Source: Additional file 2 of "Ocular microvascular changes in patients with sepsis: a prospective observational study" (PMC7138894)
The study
The authors image the conjunctiva with a handheld video microscope, and the retina with a portable fundus camera, in patients with sepsis or septic shock at baseline, 6 h and 24 h. Conjunctival measurements at baseline are compared with healthy volunteers, and survivors are compared with non-survivors.

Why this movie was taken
It is an example clip from one patient with septic shock, in the reduced-resolution form (716 x 572) exported for the vessel-analysis software AVA 3.0. Single greyscale view of the nasal side of the conjunctiva by incident dark field (IDF) imaging, with no dye. Green light (530 nm) is absorbed by haemoglobin, so red blood cells look black or grey; vessel walls are not visible, and a vessel shows only where it contains red cells. The study counts vessels under 20 µm wide as small. Eye, body and hand movement can shift the picture. Frame interval, scale, and which patient and time point are not stated.

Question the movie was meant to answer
How do red blood cells fill and move through the large and small conjunctival vessels of this patient?

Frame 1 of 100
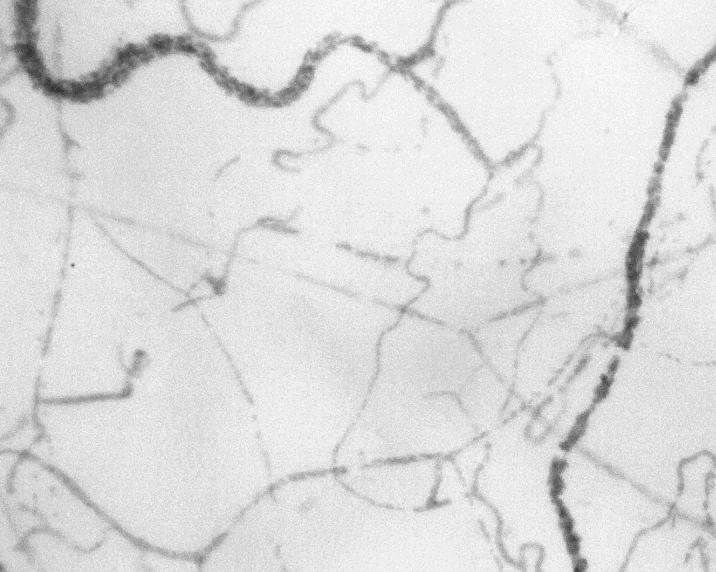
The conjunctiva is a thin, transparent membrane whose arterioles feed capillaries that drain into venules, supplying oxygen and clearing waste. Only haemoglobin gives contrast here, so each dark line is a column of red cells, and a capillary carrying only plasma disappears. In sepsis, other work links endothelial injury, stiffer red cells and leukocytes, and fibrinogen-driven red-cell clumping to patchy capillary perfusion, even when arterial pressure has been restored. The movie will test which vessels carry red cells, and how steadily.

At this moment red cells fill the network unevenly. The widest, winding vessel and the long, straighter one hold dense but granular columns, which suggests that cells travel in clumps separated by plasma; these are probably venules, since branches join into wider trunks, but flow direction is needed to confirm it. Short pale gaps cut the straighter column, either plasma between clumps or overlying structures. Among the small vessels, some carry continuous thin lines, while others break into dashes and isolated dots, so cells there are sparse or in separated trains. Some segments end abruptly, perhaps because they empty of cells or dip out of focus. One frame cannot distinguish slow, stopped or intermittent flow.

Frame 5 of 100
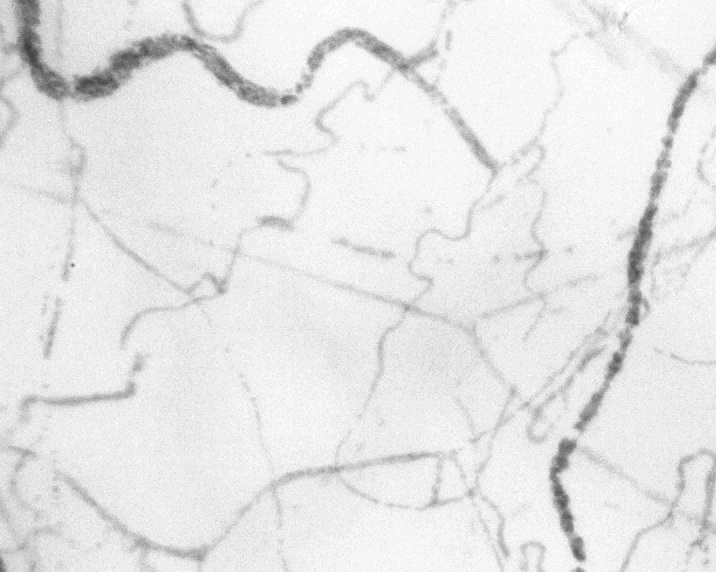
Red cells are moving through most small vessels in trains, with plasma stretches between them. The oblique capillary beyond the fork of the left-hand vessel shows this best: its column breaks, the remaining cells clear toward the next junction, and a new train advances from the fork until it fills the gap. Beyond that junction, another front pushes steadily into a curved channel that was invisible while it held only plasma. So several abrupt ends in the first frame were travelling train ends, and those plasma-only vessels were open. One faint vessel beside the long central one differs: its separated red-cell columns hold their places, so flow there is stopped or nearly so.

In the wide winding vessel, a cell-poor stretch shifts away from the side branches toward the thicker trunk, which supports the guess that it is a venule. In the straight vessel, plasma gaps creep away from the lower bend, moving only about a tenth as far per frame as cells in the oblique capillary. Uneven sharing of cells at forks or red-cell clumping could produce the trains; these frames cannot separate them, and absolute speed stays unknown without a frame interval.

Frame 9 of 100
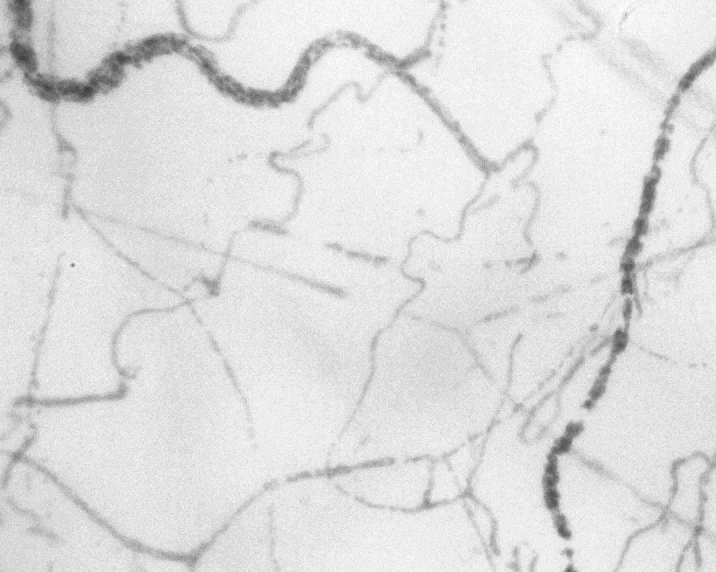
Perfusion here is intermittent, with repeated red-cell trains. The oblique capillary beyond the left-hand fork goes through a second cycle: the old train's tail clears toward the central junction while a new front follows in nearly equal steps, leaving a plasma stretch between them. Because the front advances steadily while the column breaks, flow probably continues and it is cell supply that fluctuates. Uneven sharing at the fork fits: a gap also travels along the feeding vessel and into its other branch. Nearby, cells advance along a descending capillary that had held only scattered dots. The faint dashed vessel still does not move, so stopped and flowing vessels lie side by side.

Larger vessels vary too. The winding vessel loses its two pale gaps, though its column stays granular, while the lower trunk's continuous column becomes broken. In the straight vessel, the gaps keep shifting relative to the bend, so they are plasma between clumps rather than overlying structures. That granularity fits red-cell aggregation, but does not prove it.

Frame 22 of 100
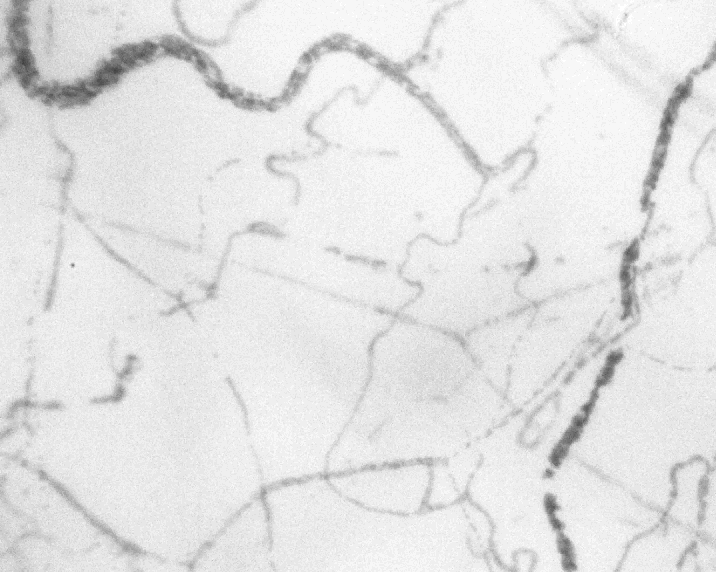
Red cells in the straight vessel travel as long clumps separated by plasma. The clean gap above its lower bend moves away from the bend and keeps its identity while widening slightly, and a second gap follows it around the bend. Their movement is not uniform: it falls to about half around frames 16 to 19 and then recovers, and the winding vessel slows at about the same time, so the two probably share a pressure change. Because plasma spans a channel several cells wide, red-cell aggregation is now more likely, with weak shear probably letting clumps persist. As the gap passes a side branch, a thin stream shows along its edge, perhaps cells joining from a tributary, as in a venule.

Small vessels keep cycling. In the curved channel past the left-hand junction, the train clears through its tight turn toward the horizontal segment, whose own train has moved on, while new cells appear at the junction. The long central capillary delivers a train to its fork and refills the descending branch; the fork's upper branch also carries cells toward it, so it is a second inlet. Flow continues in these paths with intermittent red-cell delivery, but the nearby dashed vessel remains still.

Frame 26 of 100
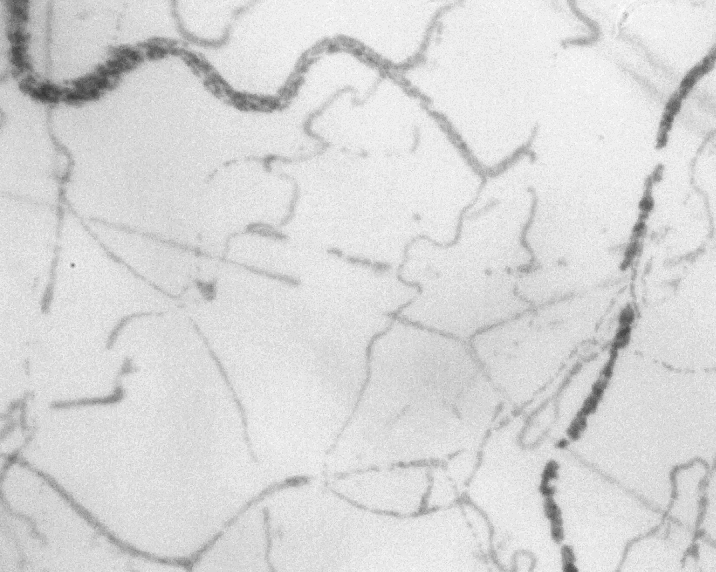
The straight vessel now behaves as a collecting venule: its clumps keep moving away from the lower bend, and the plasma gap upstream takes in a thin stream where side capillaries join. That stream hugs one edge instead of mixing, as expected in slow laminar flow. The gap beyond this junction moves almost twice as far as the gap near the bend, probably because tributary inflow speeds the column, although a narrower lumen could do the same.

The winding vessel's tip drains two capillaries: one train's tail clears down into it, while the other limb's tail withdraws toward the same junction and a fresh column climbs behind it. This convergence strengthens its identification as a venule.

Cell delivery remains cyclic. The left-hand junction refills the curved channel and sends a train down the descending capillary, and a dense front advances along the lower trunk behind sparser cells. These paths are open, with intermittent red-cell supply.

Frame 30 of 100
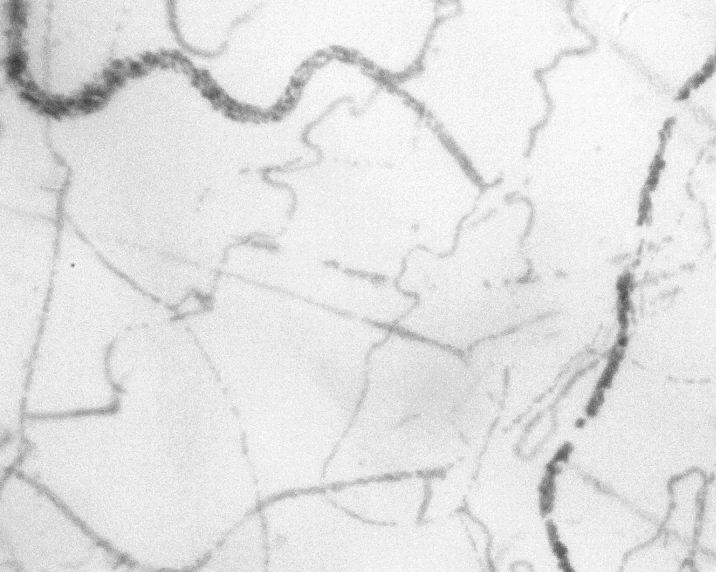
Red-cell trains pass from vessel to vessel, but flow itself now falters in places. The long central capillary completes another cycle: the old train's tail clears through its fork, leaving the descending branch nearly empty, while the next front reaches the fork. Cells in the fork's upper branch, which had been streaming toward the fork, slow about tenfold from frame 28. This second inlet stalls while the first keeps running, probably because pressure at its two ends has become nearly equal. The dashed vessel above is still motionless.

The venules slow too: by frame 30 the straight venule's clumps move only about half as far per frame as at frame 26, and the winding vessel slows with them, so both flow and red-cell supply fluctuate. The lower trunk's dense front still runs on to a side branch.

The left-hand junction is a distributor. The tangled capillary carries its cells away from the junction, up toward the winding vessel, while two other outlets become sparse. One of these, the curved channel, drains into the fork's left branch, whose own front has now advanced past that meeting point. The winding vessel's limb drains almost clear, and a fresh train approaches along the capillary above it, further supporting a venule.

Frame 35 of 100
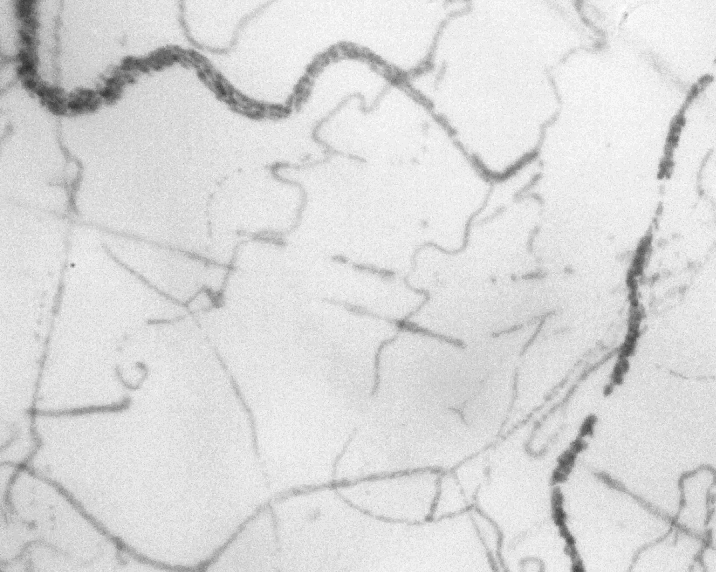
The network's supply side is becoming clear. The long central vessel, earlier called a capillary, is probably a small arteriole: its train passes the fork into the descending branch, crosses the straight venule without joining it, and appears beyond within about five frames. It does not divide there. Cells in the fork's upper branch stay almost where they are, so that former inlet remains stalled beside a fast vessel. The arteriolar front advances several times farther per frame than the venule's clumps, which still keep their shape. Faster flow on the feeding side and slow flow in a wider collecting vessel would favour clumps persisting in the venule. The tail soon leaves the fork, and another train is already almost there.

The lower trunk also looks like a feeder. Its front divides into several outlets; one carries cells toward the straight venule, while the side branches join the curved path below. From there, a new front climbs behind the old train's withdrawing tail toward the winding vessel. That vessel's other limb delivers its awaited train to the tip, confirming convergence. Intermittent supply therefore begins at least as far upstream as these feeders, so forks within the capillary bed cannot be its only source.

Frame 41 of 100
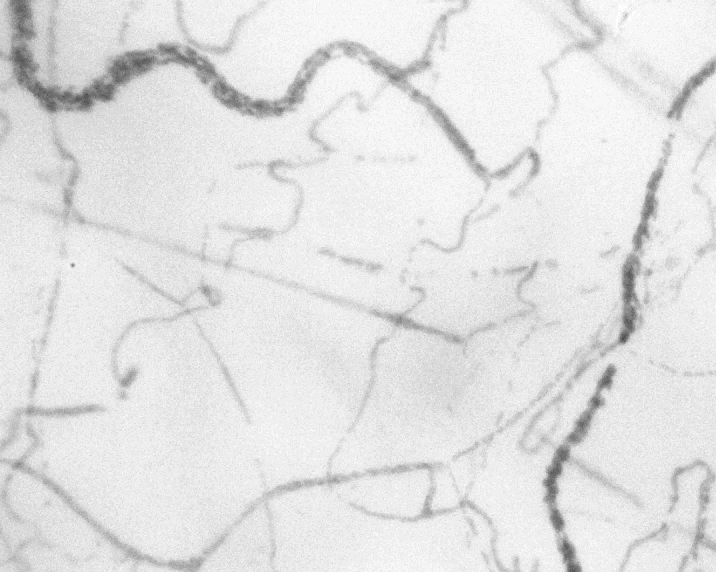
Red cells can now be followed along a complete path from feeder to venule. The capillary climbing past the arteriolar fork is supplied from the curved path under the lower trunk and crosses the arteriole's stalled upper branch. Its front climbs the bends step by step, while the train ahead reaches the hooked limb beside the winding vessel's tip and joins it. The tip's other limb, fed from the same curved path, is between trains, with the old tail nearing the venule and a new front well below.

Trains reach the arteriolar fork repeatedly, and the latest is a long, nearly unbroken column, so supply is temporarily richer. Successive fronts slow over the same last stretch before the fork, where the column is darkest, perhaps because the lumen widens. The dashed vessel, motionless until now, starts to creep from about frame 37, its columns keeping their spacing as they edge toward the left-hand feeder. A stopped vessel can therefore restart, though far more slowly than its neighbours flow.

In the straight venule, the leading end of the main clump frays and stretches into the plasma gap ahead, narrowing it, whereas the clump upstream stays compact. Any aggregation is therefore probably loose enough to come apart where tributary inflow speeds the column.

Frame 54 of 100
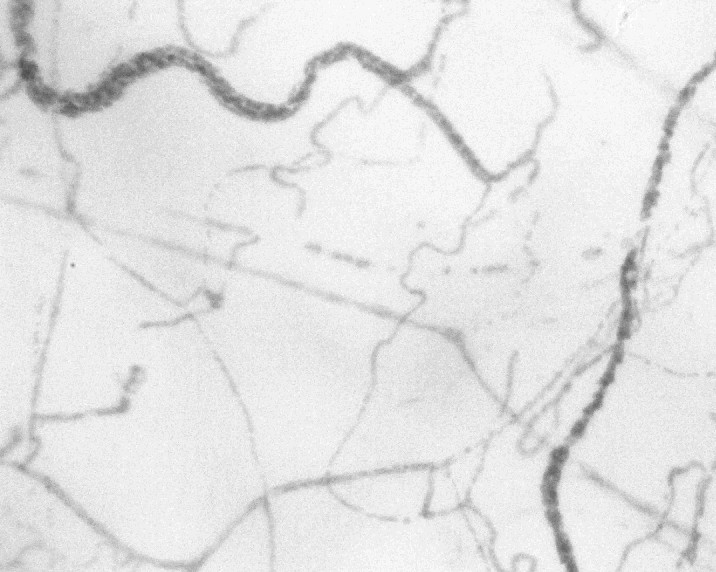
Flow reverses in one vessel while the winding venule's tip keeps filling. Cells stalled in the arteriole's upper branch edge toward the fork, then from about frame 44 move back away from it, and the branch has emptied by about frame 53. Arteriolar trains meanwhile keep entering the descending branch. A branch lying between two supplies can reverse when a small pressure change tips their balance, which is the likely explanation here.

Capillary outflow converges on the winding venule's tip. One red-cell train climbs past the upper branch, slows in the hooked limb after the previous train has drained, and reaches the tip still as a discrete train. The other limb now holds an unbroken column back to the lower trunk's side branches, while a third feeder, from above, has just passed a train's tail. With feeders out of step, the venule can stay filled although each capillary is intermittent.

In the straight venule, the plasma gap passes the side junction and keeps moving, with tributary cells threading along one edge, and the gap ahead has gone after the frayed clump spread into it. Both venules slow again near frame 47. With earlier dips near frames 16 to 18 and 31, the spacing is close to 16 frames, so the heartbeat is a likely cause.

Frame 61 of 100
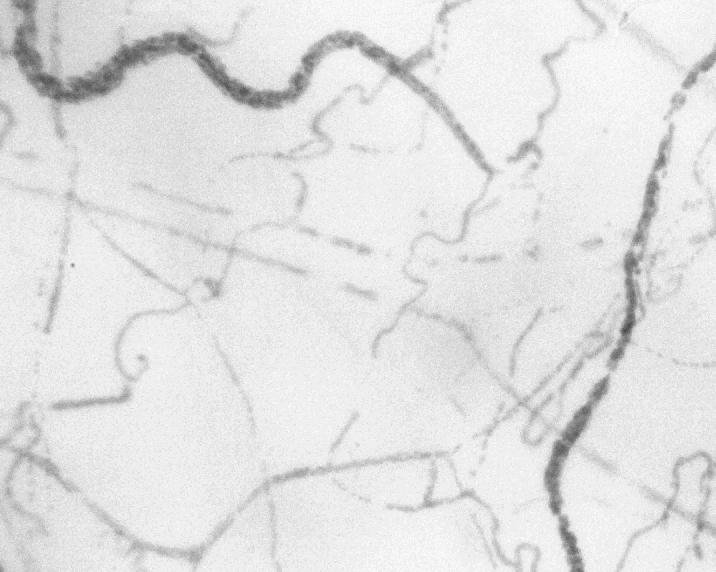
The capillary outlets into the winding venule's tip take turns. The third feeder's old train drains into the tip while a new front comes down the kinked capillary and nearly reaches the hooked junction. The limb from the lower trunk, unbroken a moment ago, loses its supply: its tail withdraws upward and a new front follows across a plasma stretch. The venule stays filled, so mistimed inflows probably smooth delivery here.

Neighbouring capillaries run at very different speeds. In the left branch of the left-hand fork, two successive fronts reach about the same point five frames apart, whereas the adjoining curved channel takes the whole interval for one front to reach its tight turn, and another climbs the tangled capillary away from the junction. The capillary climbing toward the hooked limb slows most: its dense train now moves only about a quarter as far per frame as before, although the venules are in a fast phase. This slowdown is therefore local, perhaps from its own resistance or a weaker inlet pressure.

In the straight venule, the leading plasma gap moves well past the side junction, and a notch beyond the lower bend becomes a clear gap. Faster downstream flow is probably pulling the loose column apart.

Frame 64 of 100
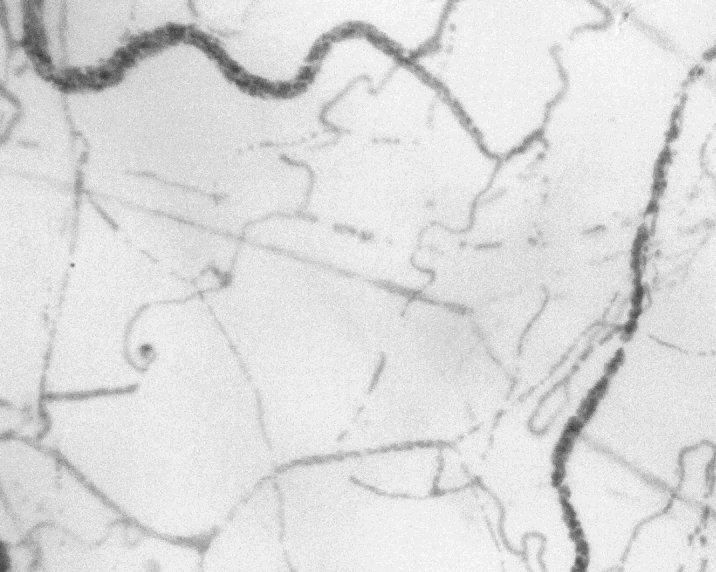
Both ends of the network show red-cell trains arriving just as earlier ones leave. In the vessel feeding the left-hand fork, a new front passes a small bowed loop and reaches the fork two frames later. By then the oblique capillary has been left with broken remnants; the fresh train then enters it as a dense column, while some cells also appear to enter the left branch. That sequence supports continuing flow with pulsed cell supply, rather than a stopped vessel restarting.

The central arteriole repeats the cycle: its front closes the plasma gap and reaches its fork, then thinner cells refill the descending branch, which had nearly emptied.

At the winding venule's tip, the third feeder's train now joins while its own tail appears upstream. The limb from the lower trunk is still draining, and its replacement train follows, short with dots behind it. The capillary climbing to the hooked limb almost stands still. Both venules dip together again, the straight one falling to about half its earlier speed about 16 frames after the previous dip, while the oblique capillary slows little. A heartbeat damped and delayed on its way to the venules would fit.

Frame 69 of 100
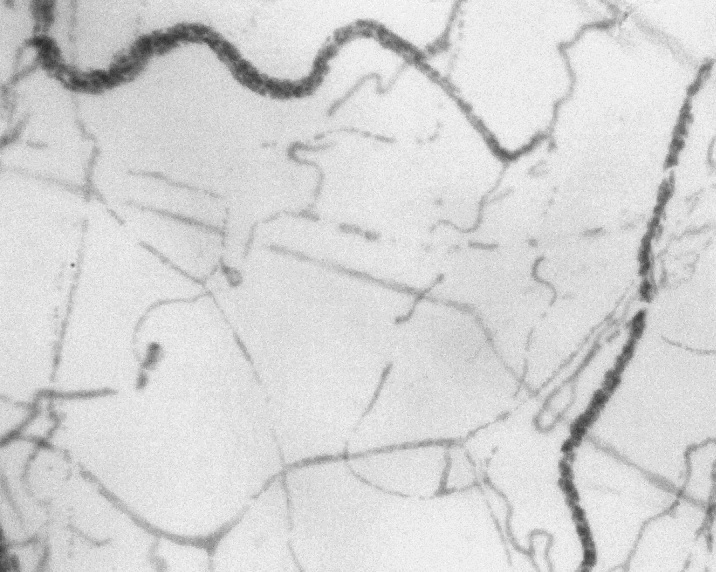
The capillary climbing to the hooked limb recovers from its near-halt. Its short, dense train speeds up several-fold and rounds the next bend, with scattered cells behind it, so the vessel was held back rather than blocked. The venules speed up as well, after their last dip, and the two changes together probably reflect returning driving pressure.

The central arteriole sends a dense train into its descending branch, which passes beneath or above the straight venule and fills the far segment within about three frames. Its upper branch beside the fork carries almost no cells, so this train is not visibly shared there. The arteriole already carries its next plasma gap.

The straight venule's plasma gap reaches the side junction, nearly closes where tributary cells enter, then reappears just downstream. Inflow there interrupts the gap without mixing away the clump pattern, while a notch farther downstream opens into another gap.

Elsewhere delivery stays cyclic. In the winding venule's lower limb, the tail climbs through the bends and a short replacement train follows across plasma. The left-hand curved channel finally pushes its train out of the tight turn toward the horizontal segment, whose own tail is withdrawing.

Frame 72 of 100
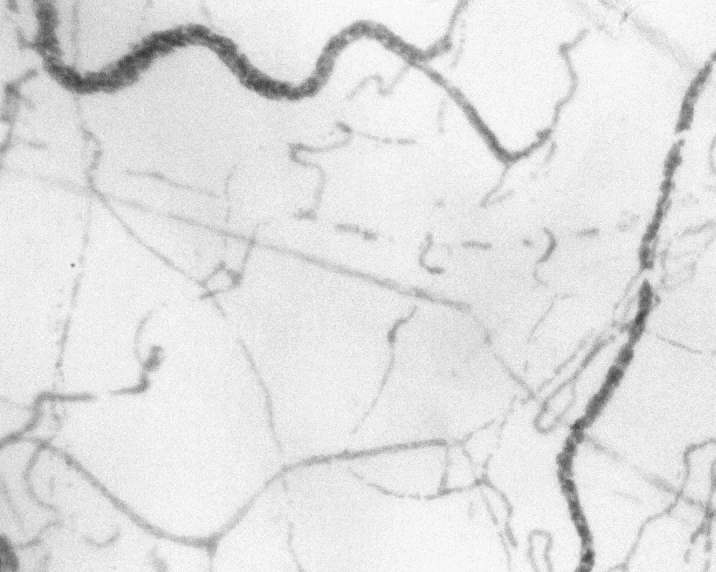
The straight venule runs fastest beyond its tributaries. Its two plasma gaps, both at or beyond the side junction, move toward the outlet in nearly matched steps. Only the lower one lags, as it leaves the junction, and it then widens into a clean break. Earlier, a gap still upstream moved about half as far. Added inflow at the junction probably contributes, but the column is also about a tenth narrower farther downstream, so a narrowing lumen may share the cause.

The arteriole carries two plasma gaps through in quick succession, then refills almost to its fork while its descending branch turns sparse. Meanwhile the capillary climbing to the hooked limb, now moving fast again, lifts one compact train around its S-bend, with a paler one thinning behind it.

In the winding venule's lower limb, three trains climb in sequence, the first almost drained into the tip, while the third feeder's tail also approaches. A fresh train fills the oblique capillary at the left-hand fork as the curved channel beyond drains. Flow continues in these paths, with pulsed cell delivery.

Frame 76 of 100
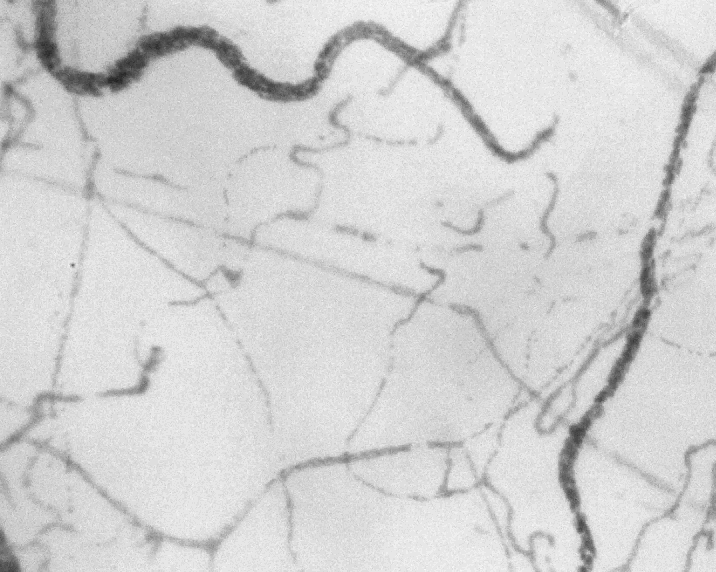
All three feeders of the winding venule's tip are now between red-cell trains at once. The last cells from the kinked third feeder and from the lower limb drain into the tip, while the train in the climbing capillary has not yet rounded the hook to reach it. This weakens my suggestion that out-of-step arrivals keep the venule filled: they sometimes coincide in delivering plasma. The lower limb and the climbing capillary both start from the curved path under the lower trunk, so a shared source may help their gaps coincide. The pause is probably brief, since the lower limb's second train is rounding its bend toward the tip and a third has crossed the arteriole behind it.

Supply continues upstream. The arteriole's column refills the descending branch, and in the lower trunk a dense front advances over the last two frames about four times as far per frame as the straight venule's gaps.

In that venule, the lower gap picks up speed after leaving the side junction, nearly matching the gap ahead, as expected where tributaries join or the lumen narrows. It narrows and grows ragged as cells spread into it, consistent with loosely held clumps.

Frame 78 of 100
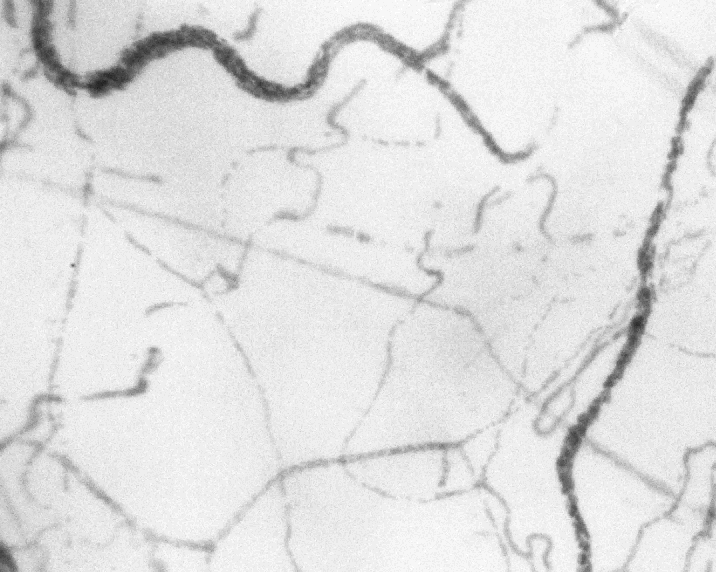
The winding venule now receives the plasma pause from its feeders, so its own tip is emptying of red cells. Its tail withdraws step by step toward the trunk, as expected if flow continues while cell supply lapses. The gap should be brief: the train in the climbing capillary is rounding the hook and the lower limb's second train is climbing its bend, both now close to the tip. A third, longer train follows past the arteriole.

Supply upstream also keeps pulsing. In the lower trunk, the dense front closes its plasma gap and reaches the outlets. The descending capillary from the left-hand junction meets this trunk but its cells continue on the far side at the same pace, so it crosses the trunk rather than feeding it. Behind its train, the oblique capillary is already breaking up.

The straight venule's upper gap advances in nearly equal steps, with the lower gap somewhat slower behind. Plasma pauses and clumps are carried along together, at a venular speed that has so far risen and fallen about every 16 frames.

